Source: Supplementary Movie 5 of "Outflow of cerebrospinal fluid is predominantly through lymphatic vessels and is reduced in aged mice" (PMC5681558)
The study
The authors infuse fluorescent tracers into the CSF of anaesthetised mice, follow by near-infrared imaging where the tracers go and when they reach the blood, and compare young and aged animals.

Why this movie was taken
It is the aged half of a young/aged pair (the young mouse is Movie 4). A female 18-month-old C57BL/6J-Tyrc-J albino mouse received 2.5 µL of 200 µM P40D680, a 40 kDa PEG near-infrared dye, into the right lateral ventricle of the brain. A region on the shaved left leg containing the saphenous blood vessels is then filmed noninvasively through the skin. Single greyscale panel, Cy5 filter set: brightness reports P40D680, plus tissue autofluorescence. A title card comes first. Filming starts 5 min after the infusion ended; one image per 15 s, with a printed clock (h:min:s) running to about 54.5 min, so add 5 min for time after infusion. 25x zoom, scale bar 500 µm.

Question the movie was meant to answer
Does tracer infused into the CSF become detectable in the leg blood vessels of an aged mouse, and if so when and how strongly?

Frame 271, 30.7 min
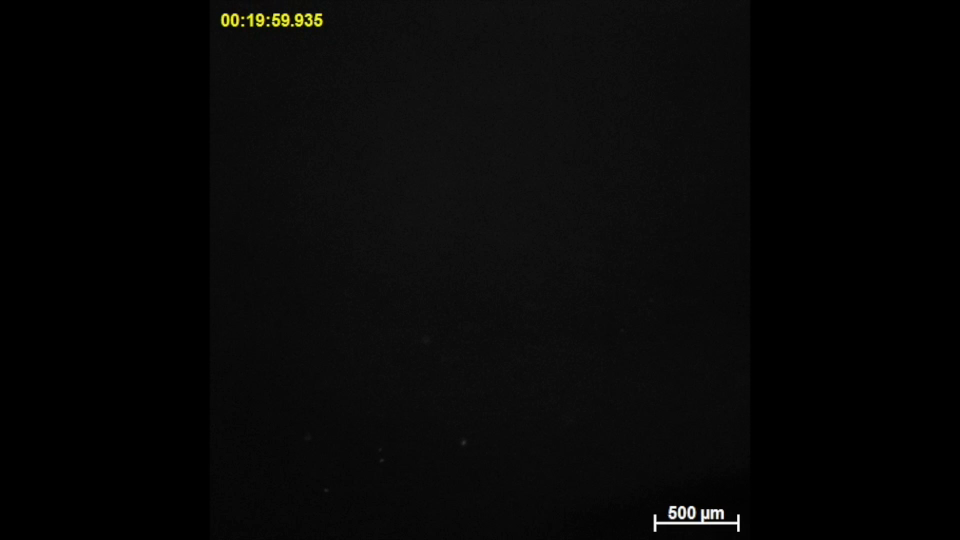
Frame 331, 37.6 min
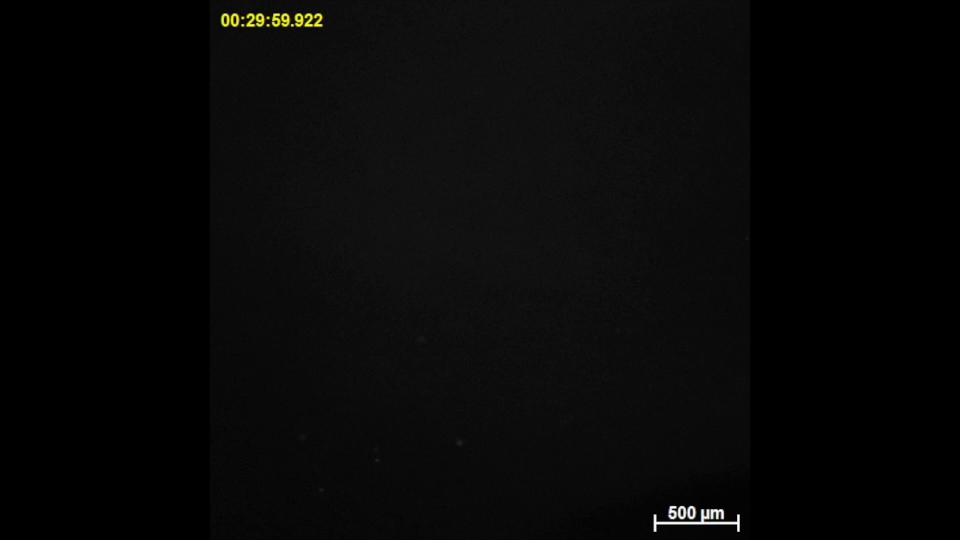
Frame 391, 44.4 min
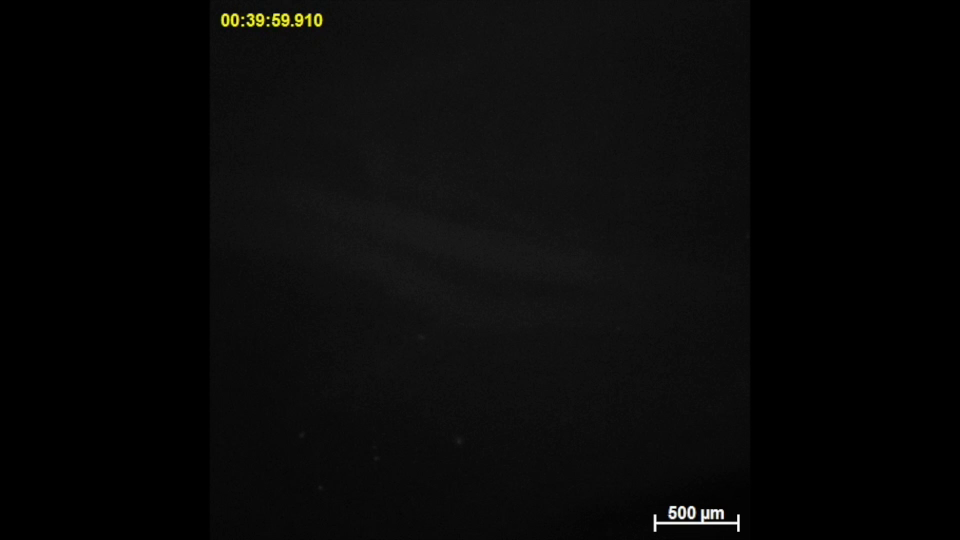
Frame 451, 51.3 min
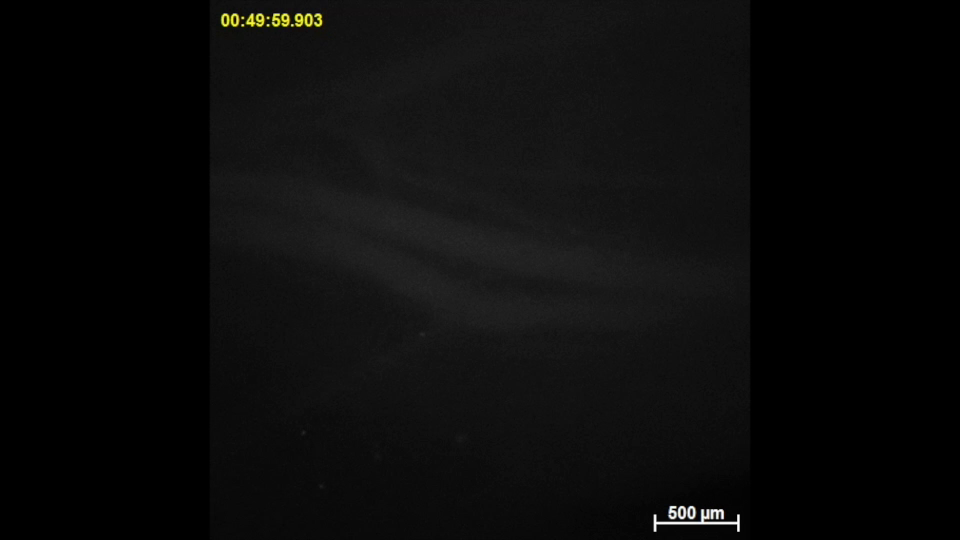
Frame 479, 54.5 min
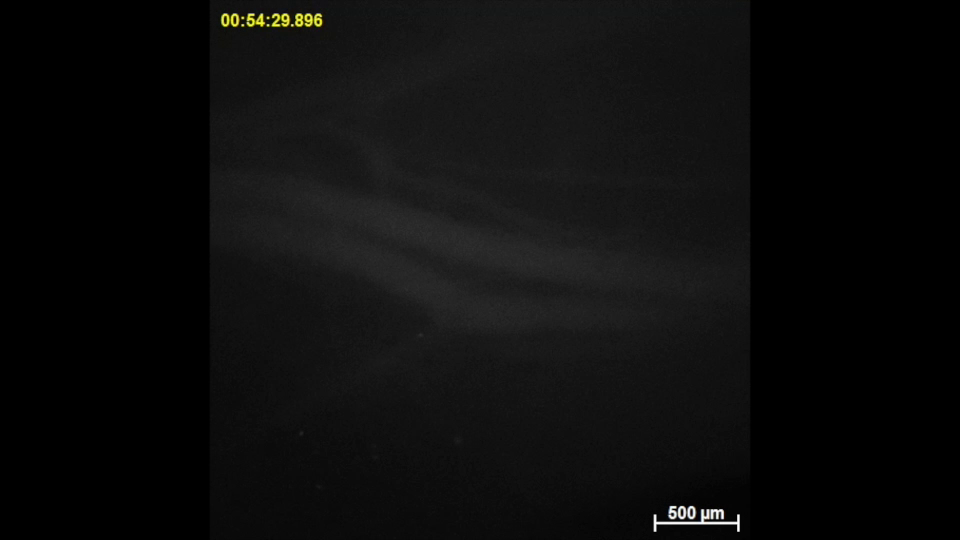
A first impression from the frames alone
The aged leg begins gaining tracer at about the same time as the young leg but climbs far more slowly. Seen: vessel-minus-tissue contrast leaves baseline at about 23 min on the clock, two vessels resolve at 32-33 min, and the rise is still going at 54.5 min. The earlier comparison put the young onset at 22-23 min, with a climb about three times as high by 52 min. Inference: the transit delay may be preserved in this pair while the amount delivered per minute is lower. That would fit fewer or weaker open exits rather than slower travel along them, and a visual 'later appearance' in old age could be largely a threshold effect of the lower slope. Unknown display scaling, a different delivered dose, a larger plasma volume or deeper vessels could give the same result.

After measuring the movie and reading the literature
"Same start" came from a mismatched control movie
One old mouse's leg vessels do gain brain-fluid dye more slowly, but the claim that they start as early as a young mouse's is not supported, because the file labelled "young" (Movie 4) appears to show another figure's animal, and the mouse pictured as young in the ageing figure (Movie 1) starts earlier.

What could not be tested comes first: there is one aged movie, no raw counts, and figures could be matched to movies only by eye.

The slow filling is real in this animal. After bleaching to a minimum at about 20-22 min, the aged vessels leave baseline at about 24-25 min, resolve as two bands by 30-35 min and still rise at the end. Both comparison movies rise about three times as far (2 of 2). Movie 4, labelled young, leaves baseline at 23-25 min, so the first reader's equal onset is reproducible as posted.

That control looks wrong. Movie 4's last frame shows the vessel tree of Fig. 5a, a Prox1-GFP mouse. Movie 1, captioned Prox1-GFP, shows the vessels, hairs and specks of Fig. 7a, the young albino mouse. Movie 5 is the mouse of Fig. 7b. Noise per grey level is alike in Movies 1 and 5 and larger in Movie 4, whose background is clipped to black. The title cards carry the posted labels, so an exchange would have happened before the cards were added. Nothing here shows that plotted data were affected.

Against Movie 1, the aged leg is later by about 4.5-7 min at 10-50% of final rise, by 5.5-9 min in a shift fit, and by 11.8 min at a fixed level. Two findings weaken this. If the display has a gamma of 2.2, the lag falls to 1-4 min. And Movies 1 and 4, both from 2-3-month mice, differ by about 4-5 min themselves. One pair cannot establish an age effect.

The published groups do better: 37.5 versus 24.2 min to blood, 20.7 versus 12.4 min to mandibular nodes, and a delay after cisternal infusion. The node delay is hard to blame on threshold, since 300 counts is small against the late slopes. Preserved travel time is therefore not supported, and the proposed cause, fewer or weaker exits, is untested here.

Part of the first reader's reasoning survives. Transit to blood means crossing 100 counts, so a slower climb must look later. Group enhancement-to-slope ratios are nearly equal across ages, which favours the first reader. A simple model of the published points gives a gap near 5 min in onset and near 10 min in crossing, but it rests on rank pairing and an assumed shape, and gives an implausible onset for one aged animal.

Verdict: slower climb, already in the paper; equal onset, most likely an artefact of a mismatched control. Raw counts, with bleaching, onset and slope fitted separately, would settle the rest.

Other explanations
1. Onset preserved, only delivery per minute falls (first reader). For: Movie 4 and 5 curves nearly superimpose when scaled; published group enhancement/slope ratios give late-tangent intercepts of 34.0 and 35.0 min; gamma 2.2 leaves only 1-4 min lag to Movie 1. Against: linear lag of 4.5-7 min to Movie 1; published aged nodes start at 20.7 vs 12.4 min, with a 300-count threshold small against late slopes of 1136-2027 counts/min; cisternal group later and curve shifted. About 15%.
2. Fixed threshold creates the published blood delay. For: transit is defined as +100 counts, which a weaker curve crosses later. Against: node and cisternal delays. About 10% for all of it, about 45% for a large part.
3. Ordinary between-mouse variation. For: Movies 1 and 4, both 2-3-month mice by Methods, differ by about 4-5 min, so a single-pair lag of similar size proves little. Not excluded for the movies; the n=5 groups carry the age claim.
4. Deeper vessels, lower delivered dose, larger plasma or CSF volume. Could give the lower slope; a pure scale factor cannot shift normalised curves. CSF dilution is acknowledged by the authors. Not excluded.
5. Drift, bleaching, saturation. Specks nearly stable after 20 min, curves far below 255. Residual bleaching may hide a few minutes of the weak aged onset, which would make the aged leg look later than it is.

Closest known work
Nearest: PMC5681558 (source, opened): same experiment; lower slope and later transit in aged mice. Left as new: the movie/figure mismatch, and the partial confounding of transit time by slope.
PMC6794292 (opened, passages): same 100-count transit definition in glioma mice, 34.5 vs 13.6 min with six-fold lower signal; same possible confound, other disease.
PMC7706057 (opened, passages): labelled albumin; ageing reduces delivery to and elimination from the nasal/cribriform site; no blood onset.
PMC13748756 (opened, passages): aged mice show slower, later nasal turbinate enhancement by MRI with similar slopes and final levels, the opposite of preserved delay with lower slope.
PMC8855808, PMC6338719 (not opened, abstract openings only): reduced CSF turnover at 12 months; rapid lymphatic efflux.

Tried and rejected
Shift fit with Movie 4 as template: unstable across ROIs and display gamma (about +7 to -12 min), not used as evidence. The gamma check against Movie 1 was made by crossing times only, not by shift fit. Free-exponent onset fits: upper-vessel onset moves from 27.6 to 14.9 min as the exponent goes from 1.5 to 2.5, so 'true onset' is not fixed by one curve. Lower-tissue subtraction in Movie 4: floor near zero, contrast unreliable. Movies 2 and 3 not opened: neck and facial vein, not leg.

